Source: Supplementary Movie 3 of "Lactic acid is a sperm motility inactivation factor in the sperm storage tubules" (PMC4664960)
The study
Female birds keep sperm in sperm storage tubules, small tubular invaginations between the vagina and uterus. The authors look for substances in this region that affect sperm motility, and test candidates on ejaculated quail sperm in vitro.

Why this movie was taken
It compares the two mirror-image forms of lactic acid on live sperm. Ejaculated sperm were suspended in Hank's balanced salt solution, and 10 mM L-lactic acid or D-lactic acid was injected into the suspension through a glass capillary. Movement was recorded under a stereomicroscope, in greyscale; no fluorescent marker is mentioned. Two panels side by side: left labelled L-(+) Lactic acid, right labelled D-(-) Lactic acid. Each has a printed clock running from 00:00:00 to 00:00:15, read here as hours:minutes:seconds (about 15 s), although the format is not stated. Many of the file's frames are repeats. The moment of injection and the capillary's position are not marked. No scale bar is given.

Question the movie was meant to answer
Does adding L-lactic acid or D-lactic acid change sperm movement, and do the two forms differ?

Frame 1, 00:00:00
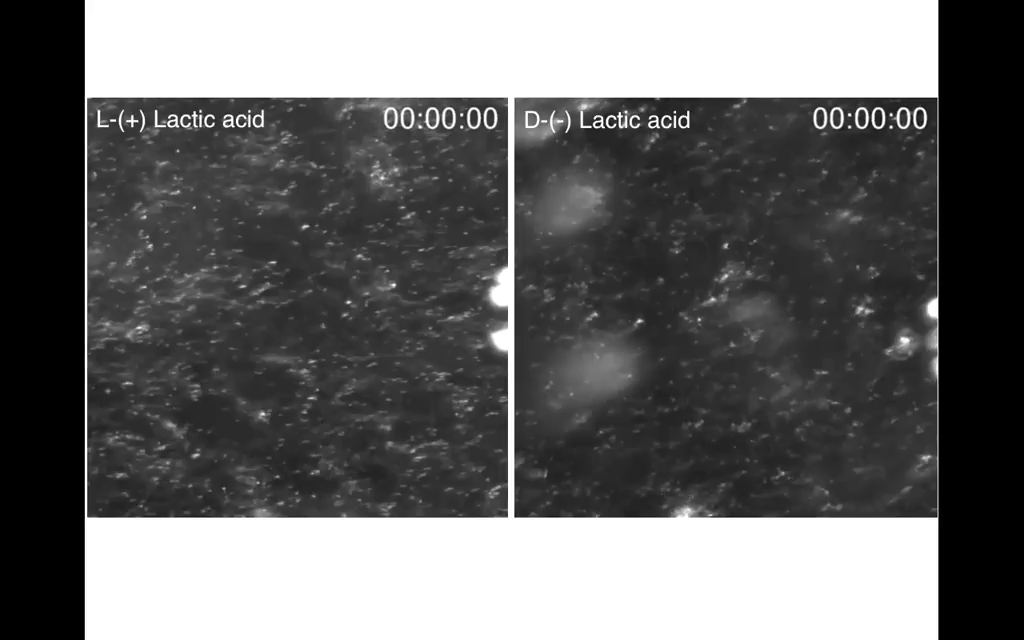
Ejaculated quail sperm are suspended in a simple salt solution, outside the oviduct. Each cell is a slender head and midpiece driven by a long flagellum, in which dynein motors burn ATP to slide microtubules and make the tail beat. In the female, sperm must stay alive in the storage tubules for days without exhausting themselves, so a local signal that reversibly quiets the flagellum would be useful.

Lactic acid is a plausible candidate because its uncharged form can cross membranes, and monocarboxylate transporters carry lactate together with a proton. Either route could acidify the cytoplasm, and low pH slows dynein in other sperm. Hank's solution is weakly buffered, so 10 mM acid should also lower external pH. The mirror forms help separate mechanisms: a general acid effect should appear with both, whereas a stereoselective transporter or L-lactate dehydrogenase would favour the L form.

At the clock's start, both suspensions contain many small scattered points and short streaks, probably parts of sperm. The L-side streaks share a rough orientation, suggesting swimming or fluid flow, while the D side has more clumps and hazy, out-of-focus masses, so the baselines are not matched. One frame cannot establish motility or whether acid has already arrived.

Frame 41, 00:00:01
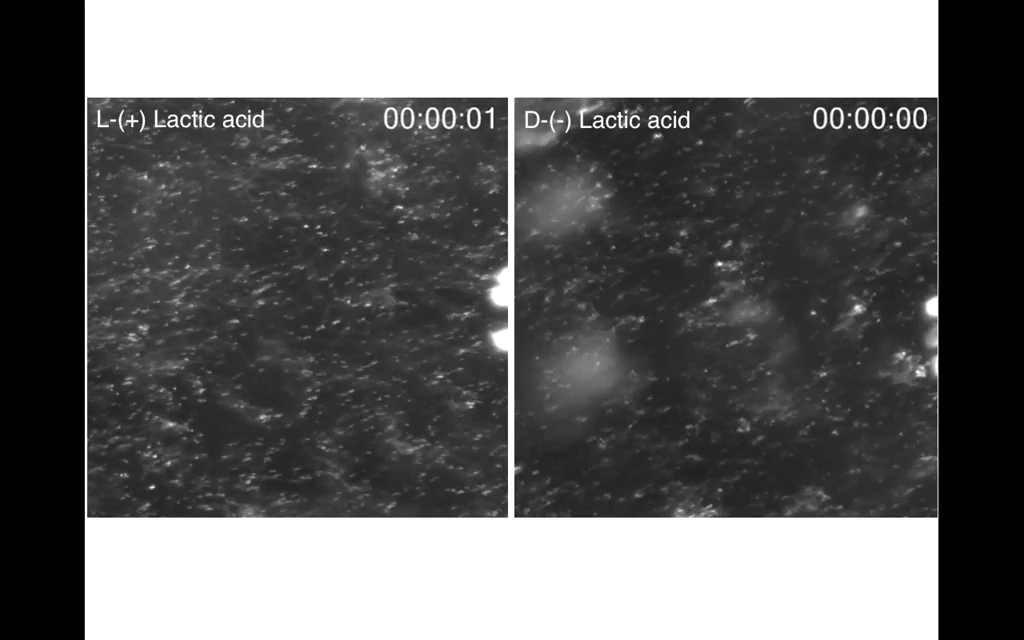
Both suspensions are moving, and active flagellar beating probably contributes. Most points and streaks have rearranged on both sides, but between a third and two-fifths of the bright points still lie where they were, several times more than chance would give. From the outset, then, some sperm are probably resting on or stuck to the dish while the others swim past them. The file repeats its first picture for roughly the first half second, so this rearrangement arrives as one jump and gives no speed.

On the D side, the larger clumps and hazy masses stay near their places across the same jump. They shift only slightly and not all in the same direction, and a clump near the edge loosens and changes shape. One uniform drift of the fluid would not do this, although uneven flow at different depths could.

On the L side, the sperm now appear as shorter, crisper streaks, still sharing a tilted orientation, but the first picture is a blurrier one, so this says nothing about speed. Neither population has visibly stopped, and there is no clear acid effect or L–D difference yet.

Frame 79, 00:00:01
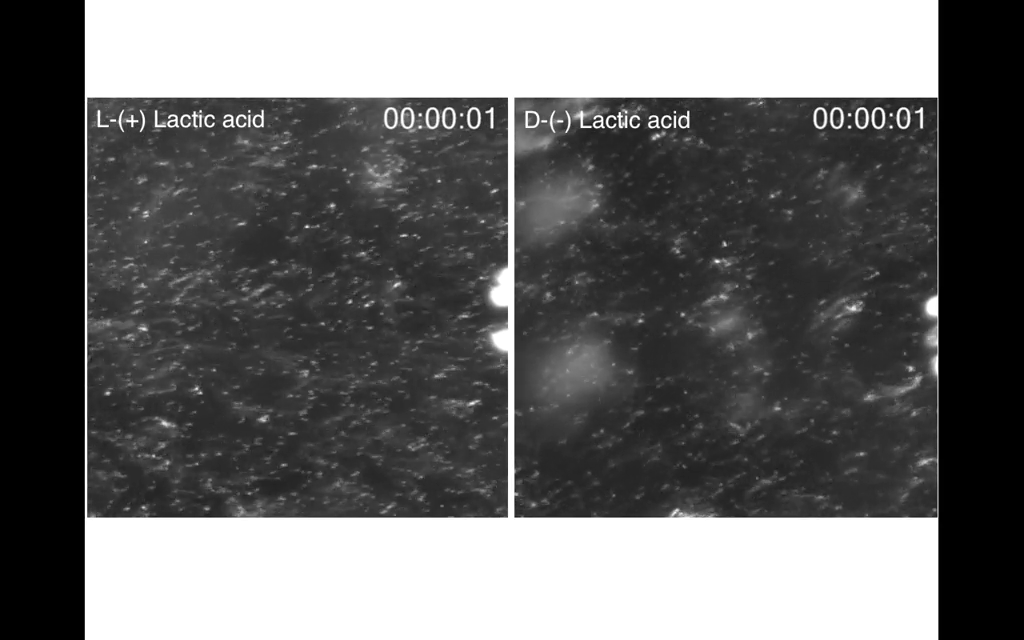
Fluid on the D side begins to stream at the end of this interval, pulling loose groups of sperm or sperm-bound material apart. The mid-field hazy mass creeps until about 1.2 s and then moves away from the bright edge several times faster, as it would if outflow from the capillary started or strengthened there, although its position and the injection time are unmarked. The compact clump at the edge opens into a long, curved strand, and a second clump nearby lengthens into an oblique bundle with much the same slant, while a small bright group in mid-field barely moves. Such shear fits fluid streaming past at different speeds. Sperm beating together could add to it, but stretching alone does not show that lactic acid acts on the cells.

Around these groups, most individual sperm keep changing position on both sides, while the same minority as before holds still. The L-side cells remain short, similarly tilted streaks. Neither population has visibly stopped, so L and D cannot yet be separated, and flow now makes displacement a poor measure of flagellar activity.

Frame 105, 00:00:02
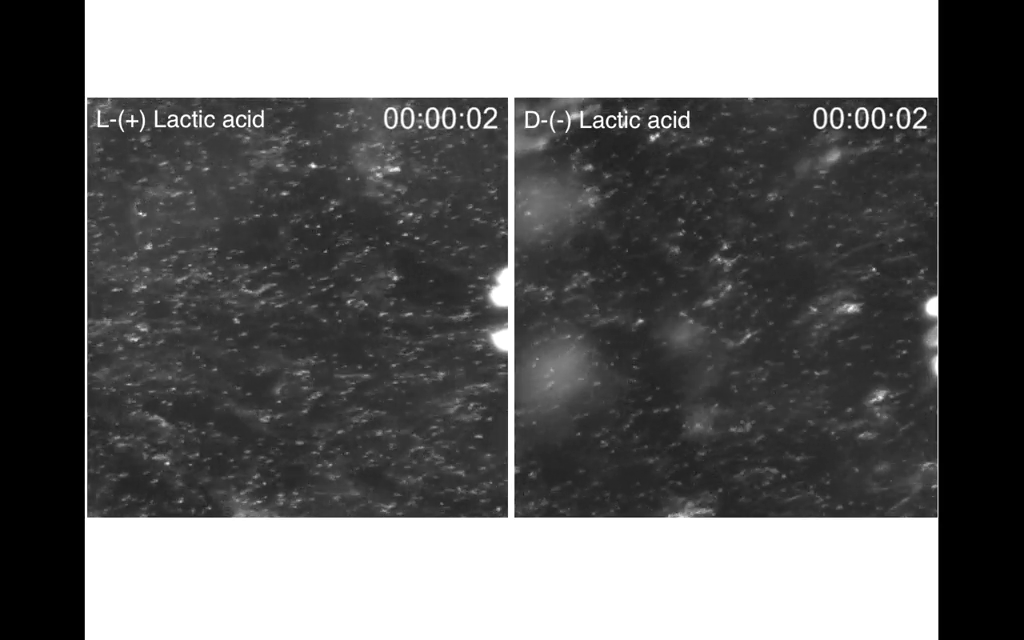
On the D side, fluid now streams steadily away from the bright edge, carrying loose sperm material with it. The out-of-focus mid-field mass drifts straight away from the edge, and an upper mass moves mainly toward the top, and a little inward, as it sharpens, so the two paths diverge. The strand drawn out near the edge shortens: its outer end is carried inward while its inner end shifts less, leaving a compact clump and a smaller group below it. The pulled-out group can therefore gather again; changing local flow, collective beating or rotation in depth could each fold it.

The in-focus oblique bundle hardly shifts, so flow probably differs with depth, or the bundle is stuck. Individual sperm around it still rearrange, which favours active swimming, although no flagellar beat is resolved.

On the L side, sperm also keep changing places, and their streaks lie somewhat flatter, probably because the flow or their swimming direction turned. Neither population has stopped, so no inhibition or L–D difference is evident.

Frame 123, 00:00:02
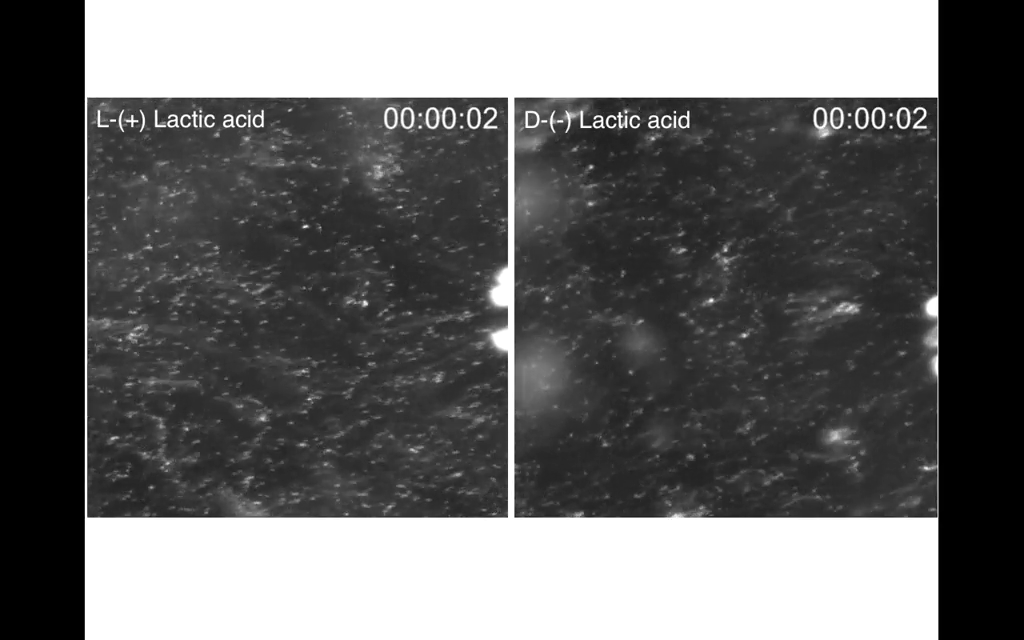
On the D side, fluid appears to be spreading inward from the edge and carrying sperm groups passively. The edge clump moves inward and down, the mid-field mass inward and the upper mass outward toward the top. These paths diverge from the fixed bright pair at that edge, probably the capillary mouth. If so, fluid is being delivered now, although the acid itself is invisible. Because the in-focus clump also travels, depth alone does not explain the uneven motion suggested earlier.

The oblique bundle barely shifts, but strands fan out from its inward side, as if it were anchored to the dish or slow debris and its loose sperm were combed downstream.

On the L side, a similar bright pair lies at the edge, and sperm rearrange into a few loose clusters, with some faint streaks pointing toward it. Cells around these structures keep moving on both sides, so neither acid shows inhibition yet. Swimming must be judged against this flow.

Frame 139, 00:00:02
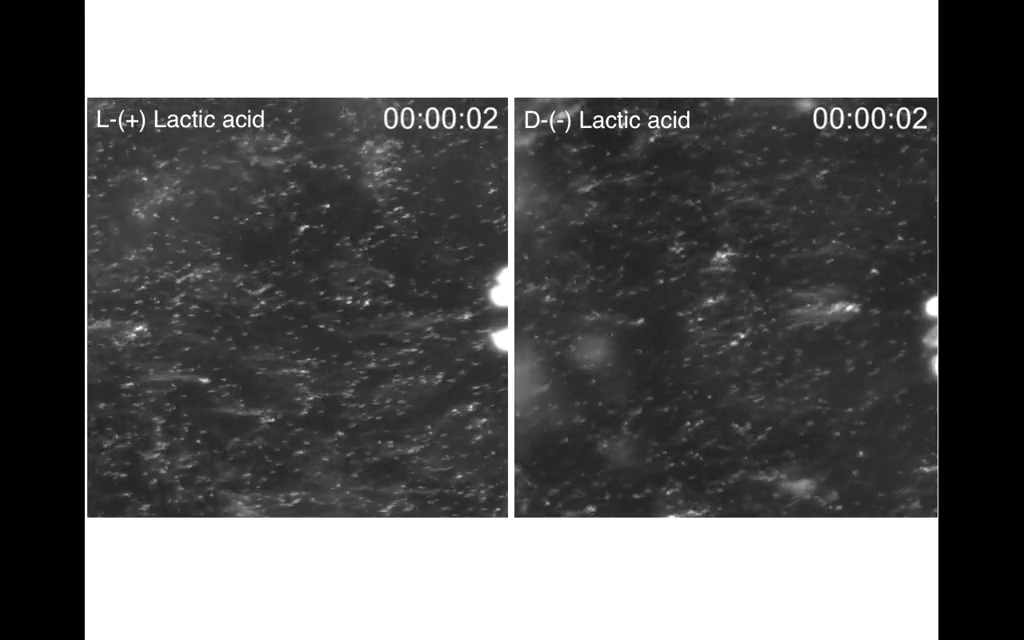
Fluid on the D side keeps spreading away from the presumed capillary mouth, so loose sperm groups are still being carried rather than steering themselves. The lower clump travels steadily inward and down, flattening and blurring as it goes, and the mid-field and lower hazy masses drift inward at a similar steady pace.

In contrast, the oblique bundle and two mid-field groups hold their places; the upper group only gathers into a tighter knot. These sperm probably stick to the dish or to each other in slower fluid near it. Because the travelling clump blurs, it may lie at another depth, so depth should not be discounted as strongly as in the last note.

On the L side, several loose groups also stay put while single sperm around them change position, and one forms a long streak that could be swimming or flow. These groups were already held before the flow strengthened, and the share of held points has not risen clearly on either side. That, rather than its occurrence with both acids, is why their stillness does not yet show inhibition: both forms could inhibit.

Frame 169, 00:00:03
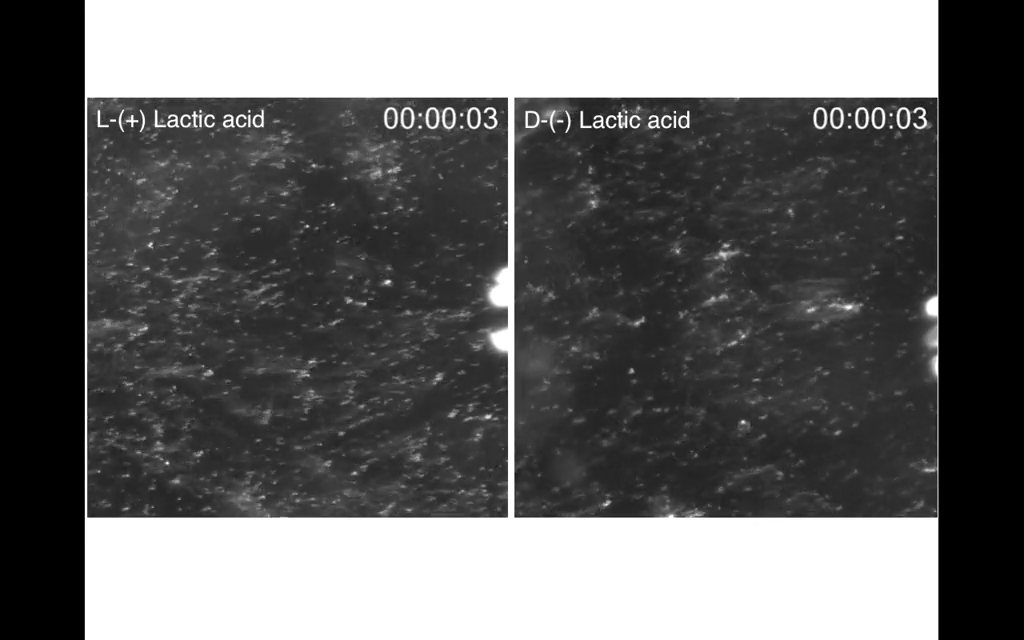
Delivery from the presumed capillary probably continues on the D side, because the fluid still carries loose sperm material away from it. The travelling clump leaves through the lower edge, and the two hazy masses drift steadily toward the side opposite the capillary, fading as they go. The bundle facing the mouth keeps its place but thins and flattens toward the line of the mouth, as anchored material would if flow combed it and stripped off loose sperm.

Beneath this drift, the mid-field groups stay put. A small loose cluster below them tightens into a compact knot, and a few single points also hold still late in the interval. They may be stuck, resting or losing motility; their flagella are not resolved, and many neighbours still change position.

On the L side, the long streak and a loose group far from the capillary disperse, while one bright point settles. Closest to the L mouth, nearly half of the points now keep their places over half a second, up from about a third, while the rest of the field is unchanged. This could be the first sperm quieted by arriving acid, but the rise is small. D-side drift has by now crossed the whole field, and sperm far from the mouth keep moving in it.

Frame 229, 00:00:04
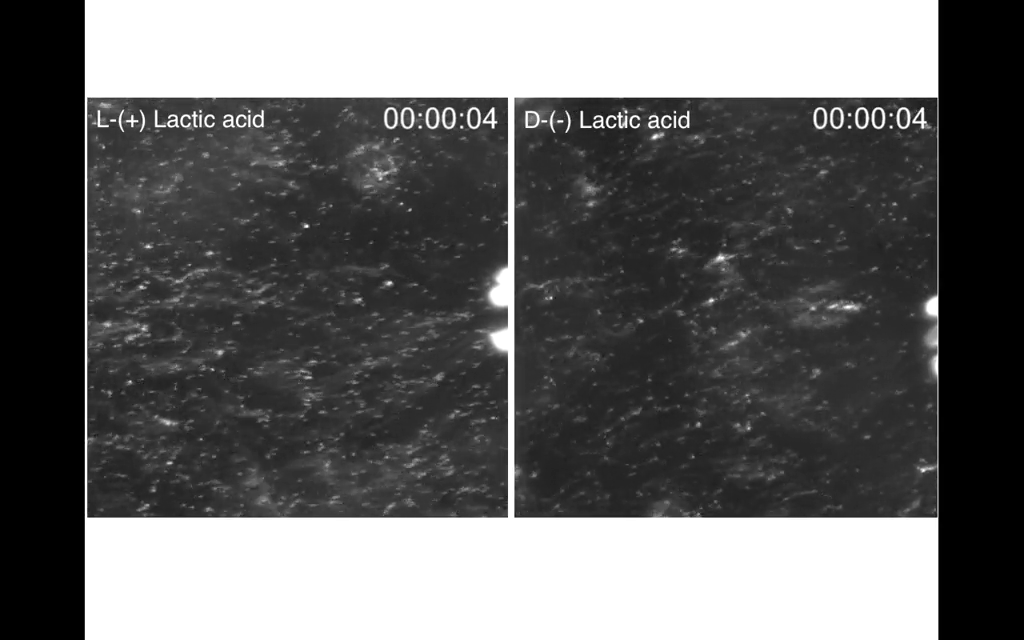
Sperm nearest the presumed capillary mouth are probably the first to stop. On the L side, about two-thirds of the points there now keep their places over half a second, against about two-fifths across the rest of the field. A patch of steady points also surrounds the D mouth, partly because the anchored bundle lies in it. Each patch reaches only about a quarter of the field's width. Most sperm beyond them still swim or are moved, around a minority that was held from the start, such as the L-side bright points that settle here.

Elsewhere on the L side, sperm line up in longer, flatter rows, while those below slant toward the mouth. Flow could comb them into this pattern. Chicken sperm also turn and swim into a current (PMC9338266), so active alignment is possible, though unproven here. Farther from the mouth, a loose group rounds up into a cloud without travelling away.

On the D side, the hazy masses fade out, removing the best tracers of delivery. The bundle and mid-field knot remain anchored, and sperm around the knot keep changing position. Neither acid shows a population-wide arrest, and the two patches are similar in size.

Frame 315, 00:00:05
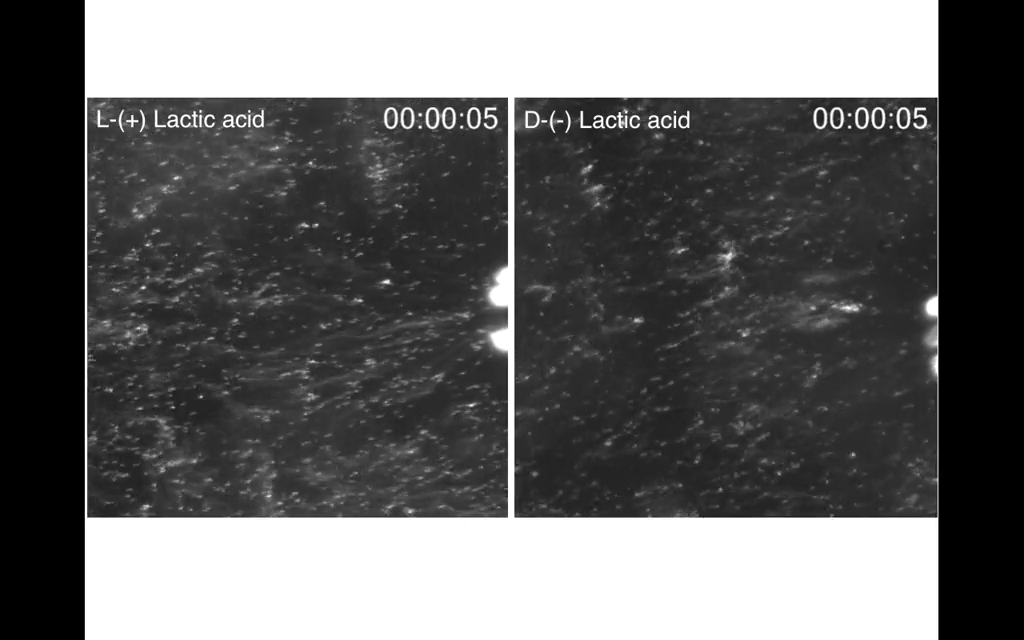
On the L side, sperm close to the presumed capillary mouth now lie in long, faint, nearly parallel streaks that converge on it, and most of them keep their places. The fluid is therefore probably orienting these cells rather than carrying them away, as it would if their heads rest on the dish and their tails trail downstream; swimming into the current could also turn them. This is the clearest sign of delivery on the L side so far, although the acid itself stays invisible.

The patch of still sperm around each mouth has barely grown. It reaches about a quarter of the field's width on both sides, so the two acids cannot be separated.

Farther from the L mouth, several loose groups keep their places through most of the interval, including an upright row at the end of the fan, while sperm within and around them still rearrange. Sticking to the dish or slower swimming could hold them there. The two bright points noted earlier also stay put, with neighbours still moving.

On the D side, the bundle and mid-field knot remain anchored, and another small group near the top holds as well. Loose sperm between them keep changing position, and neither population has stopped as a whole.

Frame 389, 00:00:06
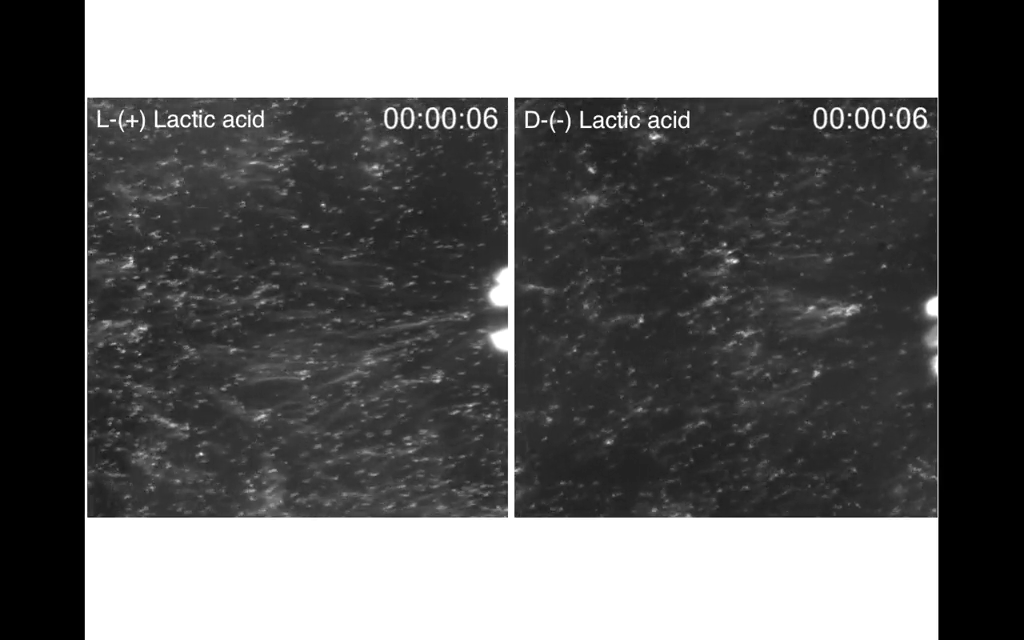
Sperm near the capillary mouth have now largely stopped on both sides, probably because the injected acid is slowing their flagella. Close to each mouth, about four in five points keep their places over half a second, while farther out most sperm still rearrange.

On the L side, a held group below mid-field forms a fan, with brighter points toward the mouth and fine, nearly parallel threads lengthening away from it. The D-side bundle has a similar form. The threads build up and persist, so they are probably tails of stopped sperm lying straight downstream rather than trails of passing cells. In this study's film of quail sperm quieted by an oviduct extract, still cells show long straight tails, whereas sperm in plain Hank's solution keep curved, rapidly changing ones. Drag on a tethered tail could still add to the straightening.

One of the two long-held L-side bright points disappears early while the other stays, so holding need not last. On the D side, the mid-field knot loosens and the bundle spreads into a wedge. The L-side still patch is slightly larger, reaching about a third of the field's width, which uneven delivery could explain.

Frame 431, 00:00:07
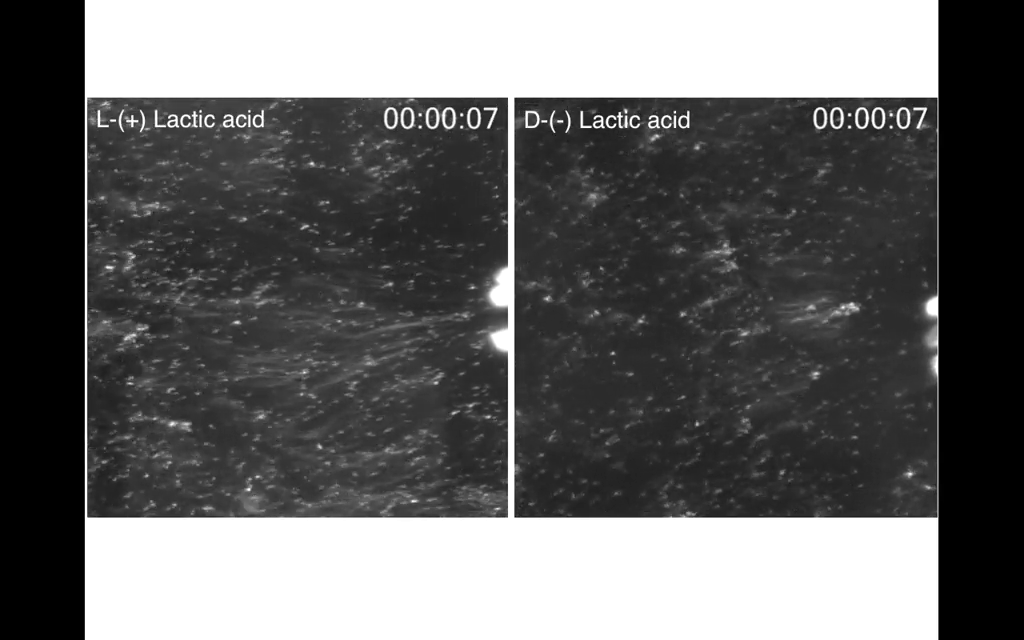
The stopping of sperm is spreading outward from the L-side capillary mouth. About two-thirds to three-quarters of the points in its inner field now hold, and the few bright diagonal threads give way to finer, more even ones fanning across mid-field, as expected if more tails come to rest and are laid straight by the outflow. Below the mouth, a dark pocket opens as out-of-focus haze clears, probably swept off by the outflow. The sperm in focus there do not thin out, and most of them hold still, so the pocket is not a place that sperm have left.

Several L-side groups farther from the mouth keep their places throughout, as does the remaining long-held bright point. A loose group in the lower far corner thins out, and the hazy cloud near the lower edge sinks and fades, so retention there is patchy.

On the D side, the mid-field knot opens further into a loose cluster, while the wedge stays anchored with a broader spray of threads behind it. Four in five points nearest the D mouth hold, and about half of those a little farther out. Both acids therefore have a still zone next to the mouth, with moving sperm beyond it.

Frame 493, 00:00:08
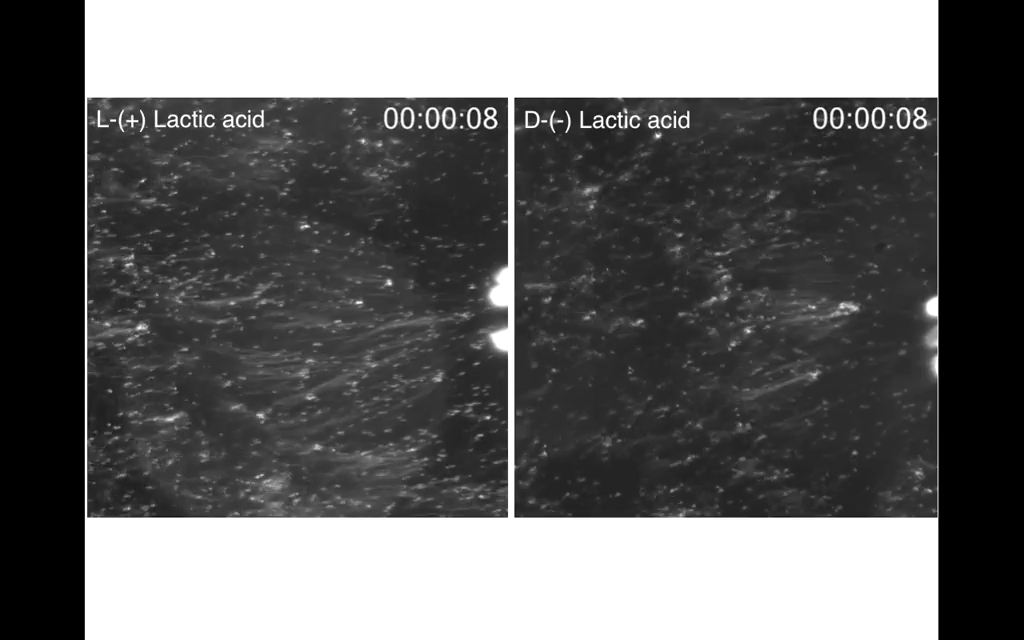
The still zone keeps advancing on both sides, and a second sperm group on the D side has become a straight-tailed wedge within it. The small bright group below the original bundle keeps its place facing the capillary mouth, while parallel threads lengthen behind it, away from the mouth, probably as its tails stop and are laid downstream. Around nine in ten points nearest the D mouth now hold.

On the L side, the thread fan persists, and a hazy, rounded area with a visible edge now surrounds it. One newly settled bright point near the fan's upper edge holds its place with faint threads trailing behind it, and two nearby points also stay put. Farther from the mouth, two held groups thin out as loose cells leave, and a short strand gathers between them and the fan.

Stillness now extends nearly halfway across the L field and about a third of the way across the D field. Flow and adhesion alone explain this less well than an arriving inhibitor: fluid had crossed the D field by about 3 s, yet sperm on its far side are still moving. Because both acids do it, a general acid effect fits, and the larger L zone may only reflect faster delivery.

